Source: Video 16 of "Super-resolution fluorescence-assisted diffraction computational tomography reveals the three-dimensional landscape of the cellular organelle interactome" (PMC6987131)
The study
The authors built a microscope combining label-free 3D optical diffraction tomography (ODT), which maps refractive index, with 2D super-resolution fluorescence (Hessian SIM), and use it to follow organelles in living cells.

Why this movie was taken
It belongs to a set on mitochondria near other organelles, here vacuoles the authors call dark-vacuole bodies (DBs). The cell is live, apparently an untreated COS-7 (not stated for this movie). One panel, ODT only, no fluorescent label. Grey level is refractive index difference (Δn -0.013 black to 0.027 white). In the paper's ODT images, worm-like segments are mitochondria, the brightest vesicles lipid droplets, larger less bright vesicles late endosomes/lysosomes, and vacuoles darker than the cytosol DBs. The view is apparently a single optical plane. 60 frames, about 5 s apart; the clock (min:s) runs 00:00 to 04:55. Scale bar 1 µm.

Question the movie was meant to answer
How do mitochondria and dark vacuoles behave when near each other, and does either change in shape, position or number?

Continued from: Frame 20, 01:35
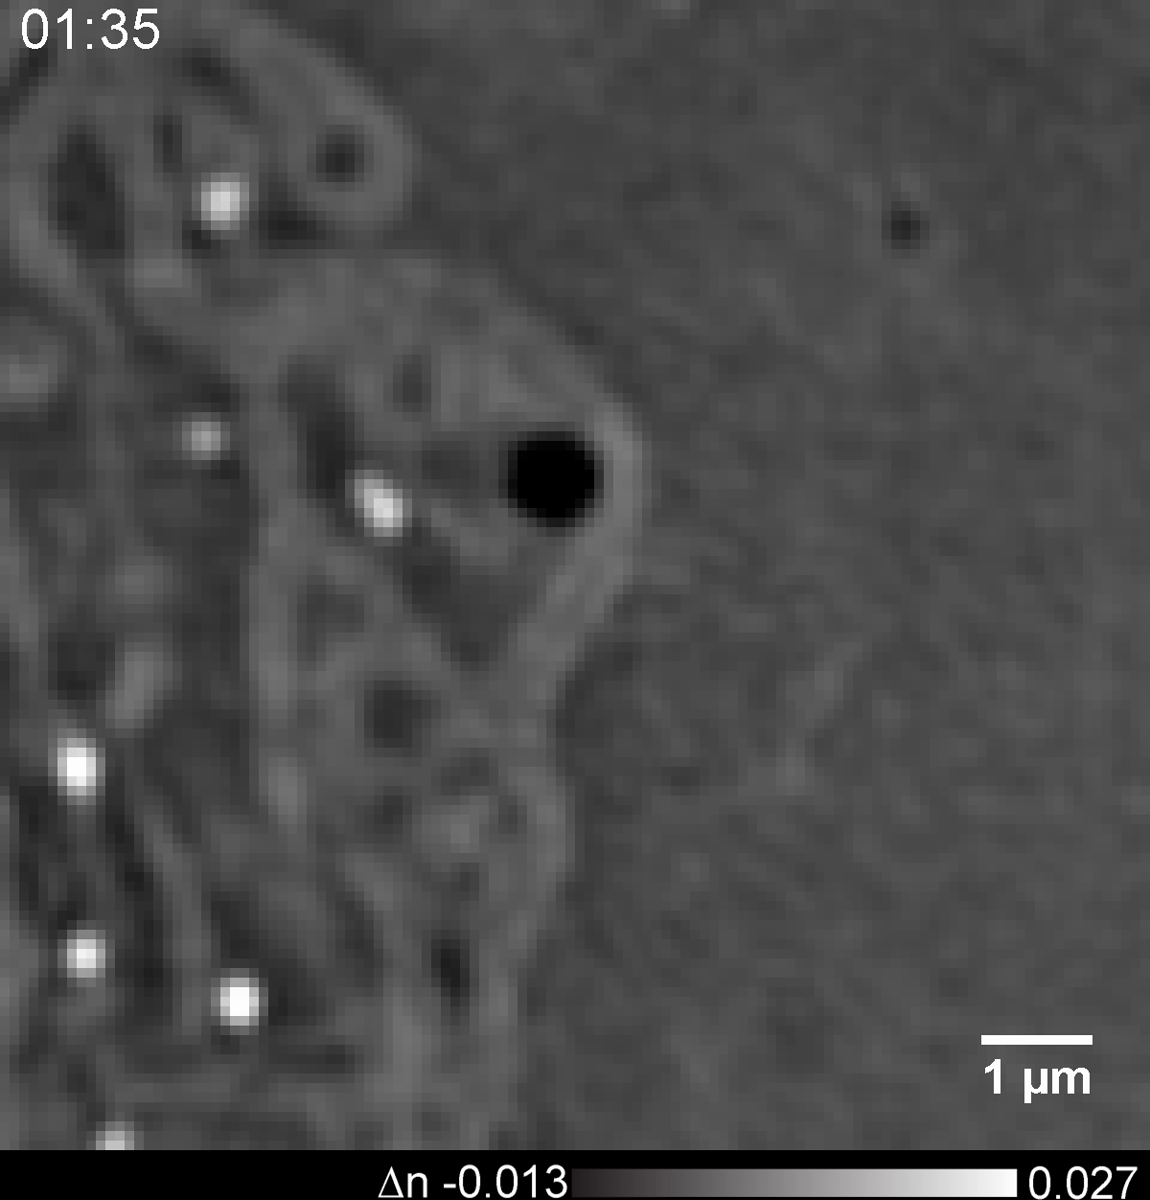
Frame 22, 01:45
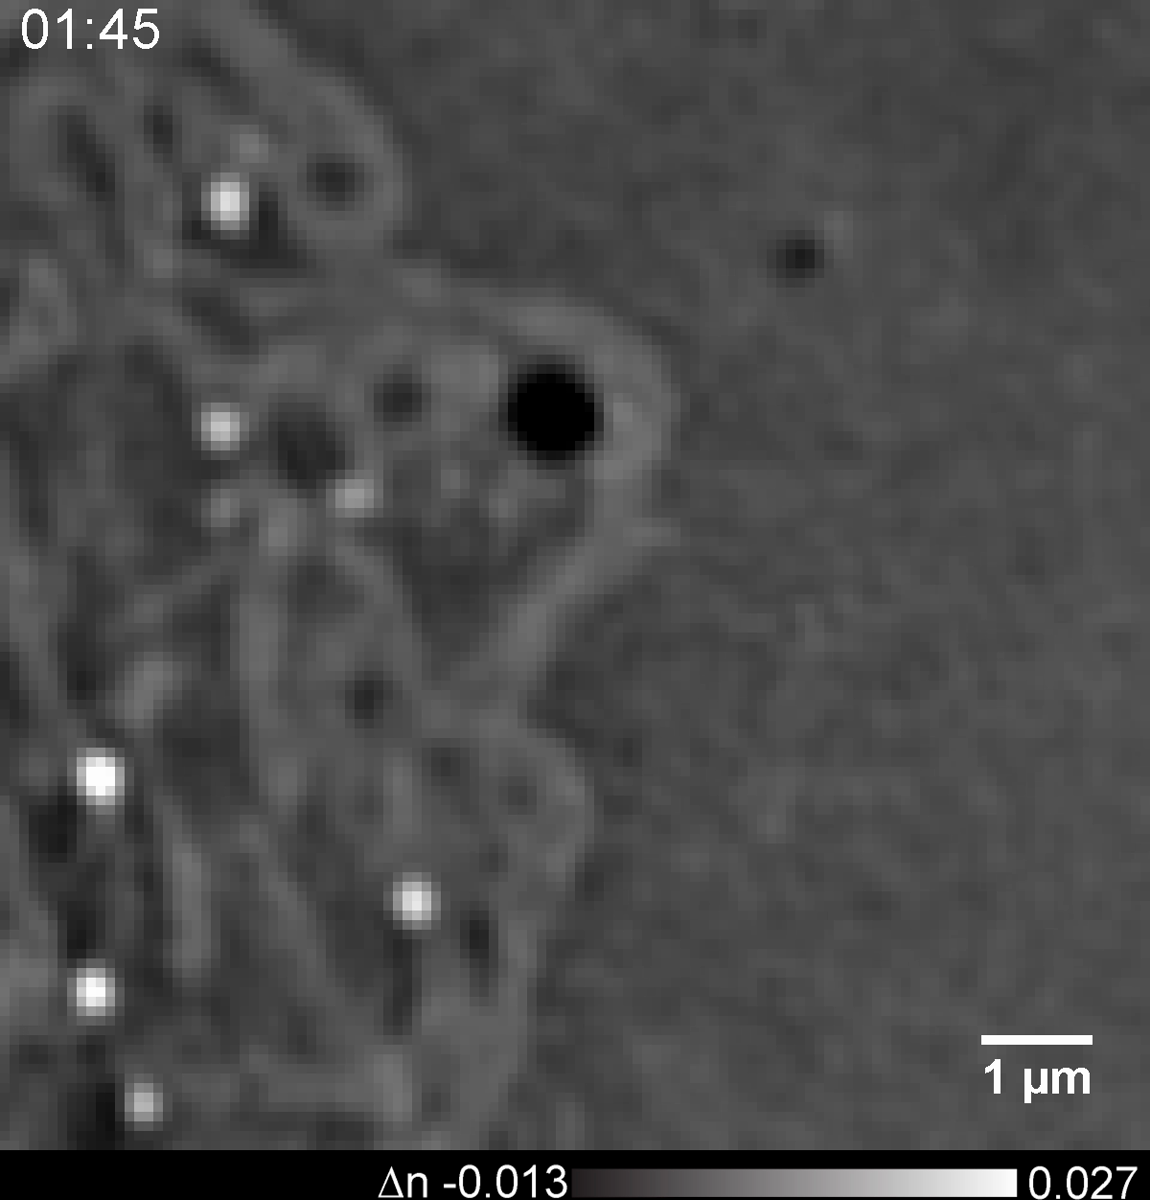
The large vacuole leaves its parking place and runs along the outer mitochondrial strand rather than through it. It creeps about 0.1 µm by 01:40, then moves about 0.5 µm by 01:45, and the strand's bend shifts with it until the mitochondrion arches over the vacuole's leading side. This renewed co-movement favours mechanical coupling or a shared track, without showing which leads. The vacuole stays round and the same size. A short spur now projects from the strand below it, so the apparently continuous strand could be branched or two overlapping mitochondria.

Deeper in, a thin tubule meeting the inner strand is clear again by 01:40. It was already visible at 01:30 and faint at 01:35, so it more likely crossed the plane than grew anew. A lower lipid droplet probably jumps about 1.6 µm in the last 5 s, fast enough for motor transport, though one droplet may have replaced another in focus.

The outlying vacuole travels about 1 µm toward the network, mostly after 01:40, with no filament visible alongside, so it probably does not need that filament to move.

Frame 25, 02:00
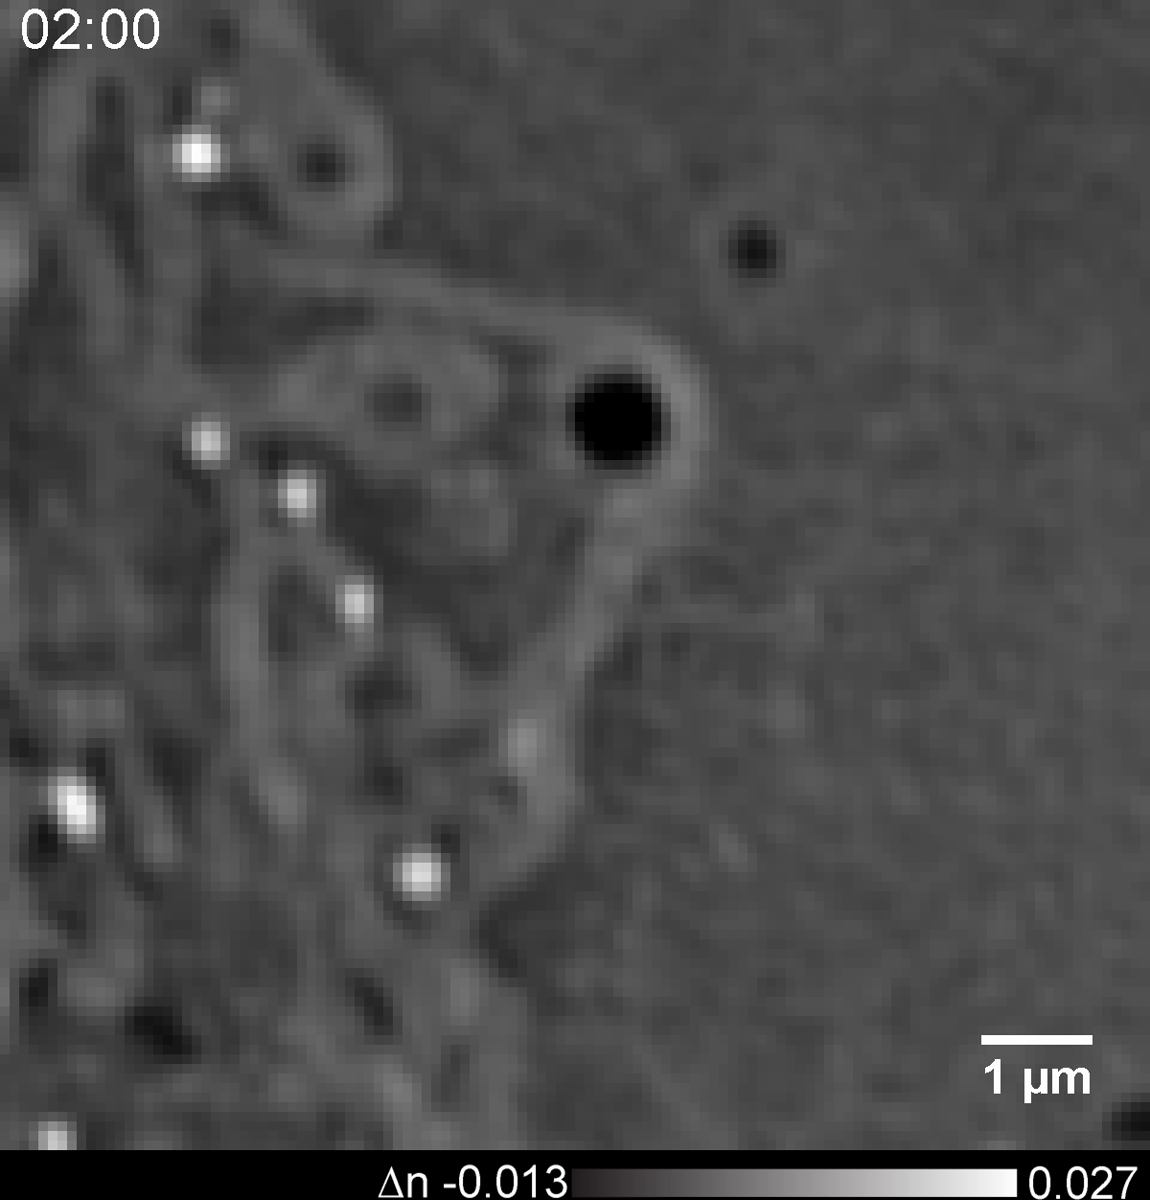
The large vacuole and the bend of the outer mitochondrial strand move outward together and the strand folds more tightly around it. The vacuole advances about 0.6 µm, in shrinking steps, and the strand's apex moves out by nearly the same amount, so the narrow spacing ahead of it hardly changes; it is the flanks that draw in. The rounded arch becomes a sharper corner with straighter limbs meeting around the vacuole. A flexible tubule pushed from inside would look like this, but so would a tethered one or a pair carried along a shared track, so the cause stays open. The vacuole stays round but measures slightly less across, about 0.76 µm against 0.82 µm at 01:45; loss of fluid or a small shift in depth could explain this.

Below, the strand's loop narrows and is no longer open by 02:00; sliding or tilting out of plane could explain this. A nearer mitochondrion shows a clear ring around a small dark spot, which may be a vacuole or just enclosed cytosol.

Two touching lipid droplets separate after 01:50, and one jumps about 0.7 µm in the last 5 s, so they had not fused. The outlying vacuole moves about 0.4 µm toward the network, mostly after 01:55, and another dark body enters the field's far edge.

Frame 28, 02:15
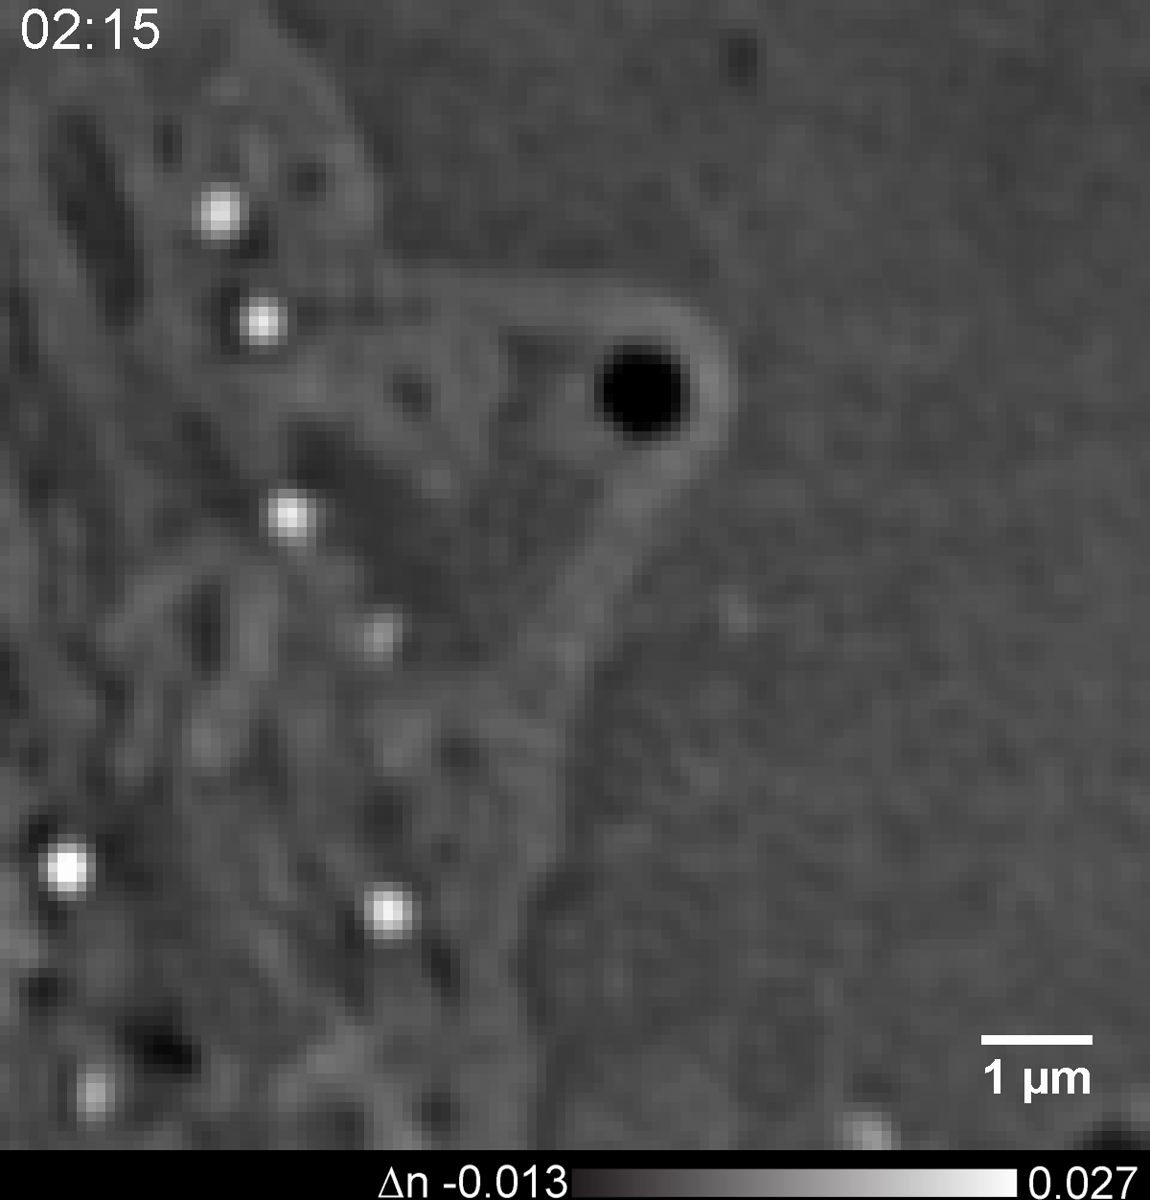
The large vacuole and the bend of the outer mitochondrion now move as a unit in both directions. The vacuole slips about 0.25 µm along the network's edge by 02:05, then moves about 0.3 µm, mostly outward, and about 0.4 µm back the other way along the edge, while the mitochondrion stays wrapped around it with little change in spacing. Because the bend follows each reversal, pushing alone fits only if the mitochondrion springs back elastically; a tether or shared track remains possible. The vacuole stays round and about 0.75 µm wide through this interval, without visible filling or fusion.

The mitochondrion's inward-hooked lower limb straightens by 02:05, which could reflect tension or rearranging overlaps. The ringed mitochondrion and its dark spot stay together, becoming less distinct by 02:15. Deeper tubules form a new arch, but branching and overlap look alike.

One lipid droplet probably jumps about 0.9 µm by 02:10. The outlying vacuole pales, then apparently jumps about 1.9 µm by 02:15, parallel to the network; a different vacuole entering the plane is possible.

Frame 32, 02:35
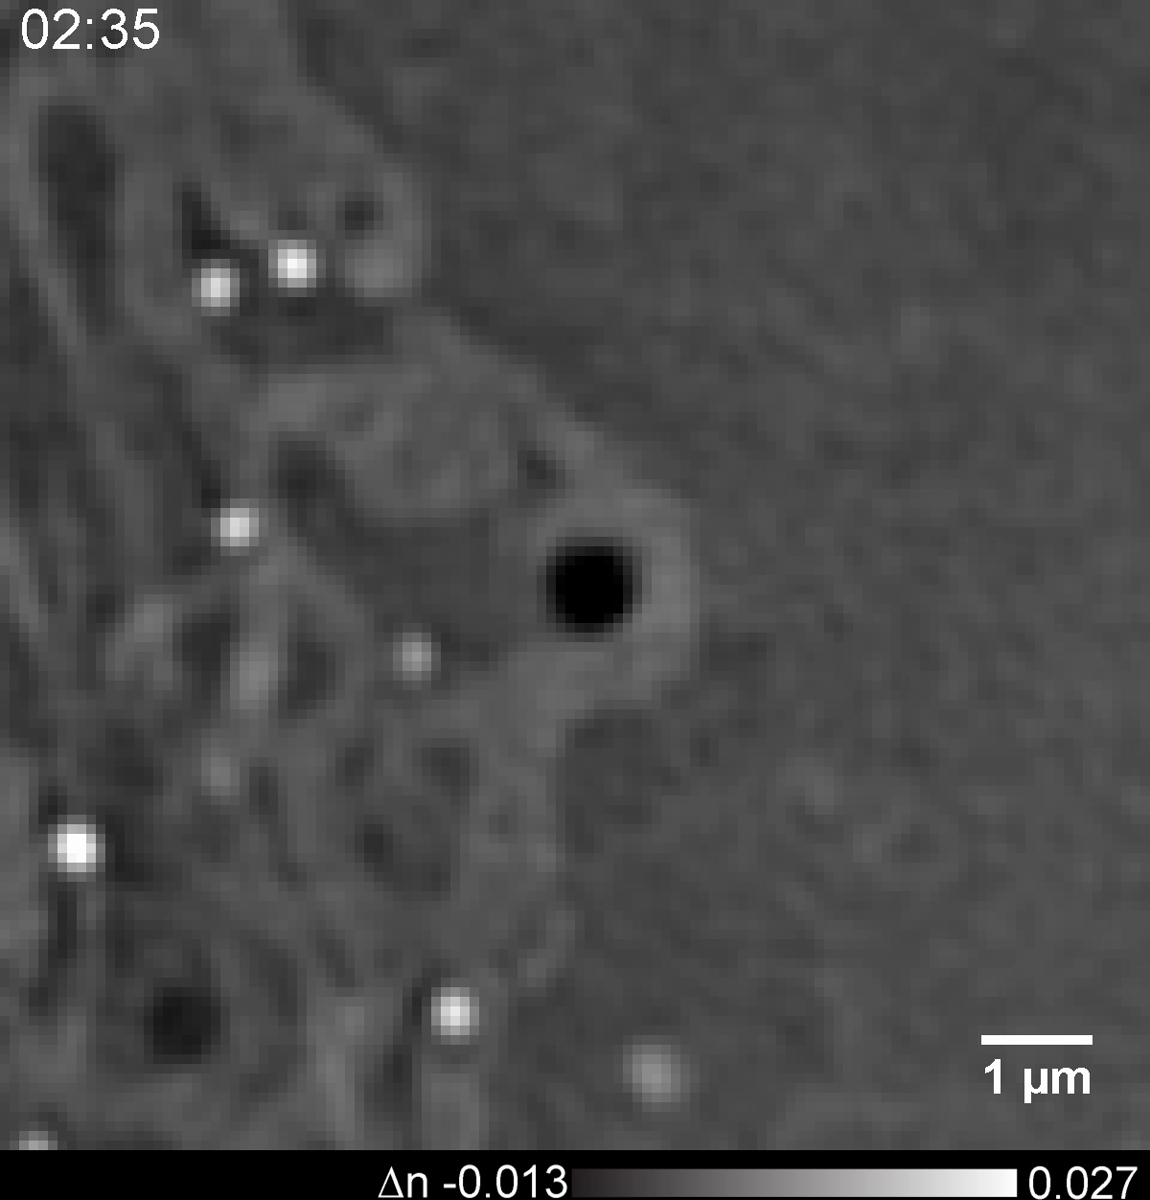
The large vacuole reverses, then runs along the edge of the network, taking the mitochondrial bend with it. It retreats inward about 0.5 µm by 02:20, then shifts toward the strand's lower end in steps of about 0.5, 0.4 and 0.8 µm, and the bend keeps pace until a tight hook surrounds the vacuole's outer and lower sides by 02:35. This quick, matched retreat makes simple one-way pushing less convincing; a tether, a shared track or elastic recoil could explain it. Without landmarks on the mitochondrion, I cannot tell whether one segment travels or the bend passes along it. The vacuole stays round and about 0.75 µm wide, a little narrower than the 0.84 µm it measured at the start.

The ringed mitochondrion becomes a filled lobe as its dark spot disappears, perhaps through tilting or overlap. Deeper in, another vacuole turns round and dark by 02:30, then pales, probably by crossing the plane.

Two lipid droplets meet, swivel and separate again, so they did not fuse. A dimmer vesicle, possibly a lysosome, approaches the network, while the outlying dark bodies are no longer visible by 02:25.

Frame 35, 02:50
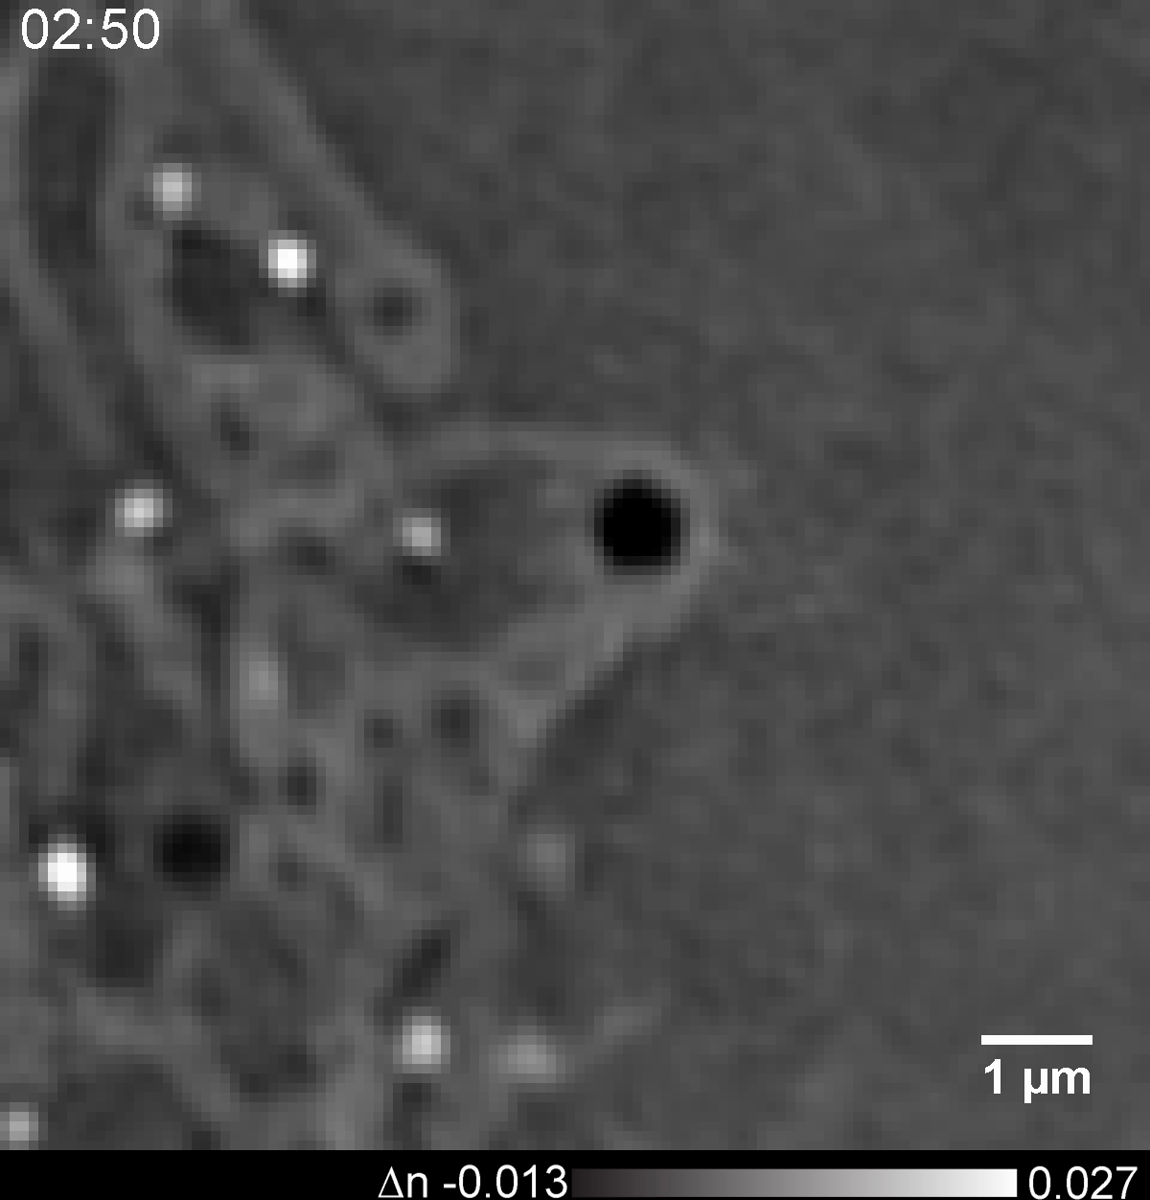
The large vacuole reverses again, and the mitochondrial hook is redrawn into a tent with the vacuole at its tip. It goes back about 0.55 µm by 02:40, slips inward about 0.2 µm, then advances about 0.35 µm, and the bend follows. The two limbs end up straighter and converge on the vacuole, with only a thin rim around its outer side, as expected of a flexible tubule held taut over a load. Tilt could also thin the rim, and a tether or shared track still fits. The vacuole stays round and about 0.75 µm wide.

The lobed mitochondrion inside the pocket withdraws about 1 µm, mostly by 02:40, clearing a cytosolic gap. A lipid droplet there moves about 1.1 µm along the pocket without reaching the vacuole. Above, another mitochondrion's ringed end extends toward the tent, its dark spot keeping pace, so the two may be linked.

A deeper vacuole probably travels about 1.5 µm, mostly after 02:40, and darkens, more likely by coming into focus than by diluting.

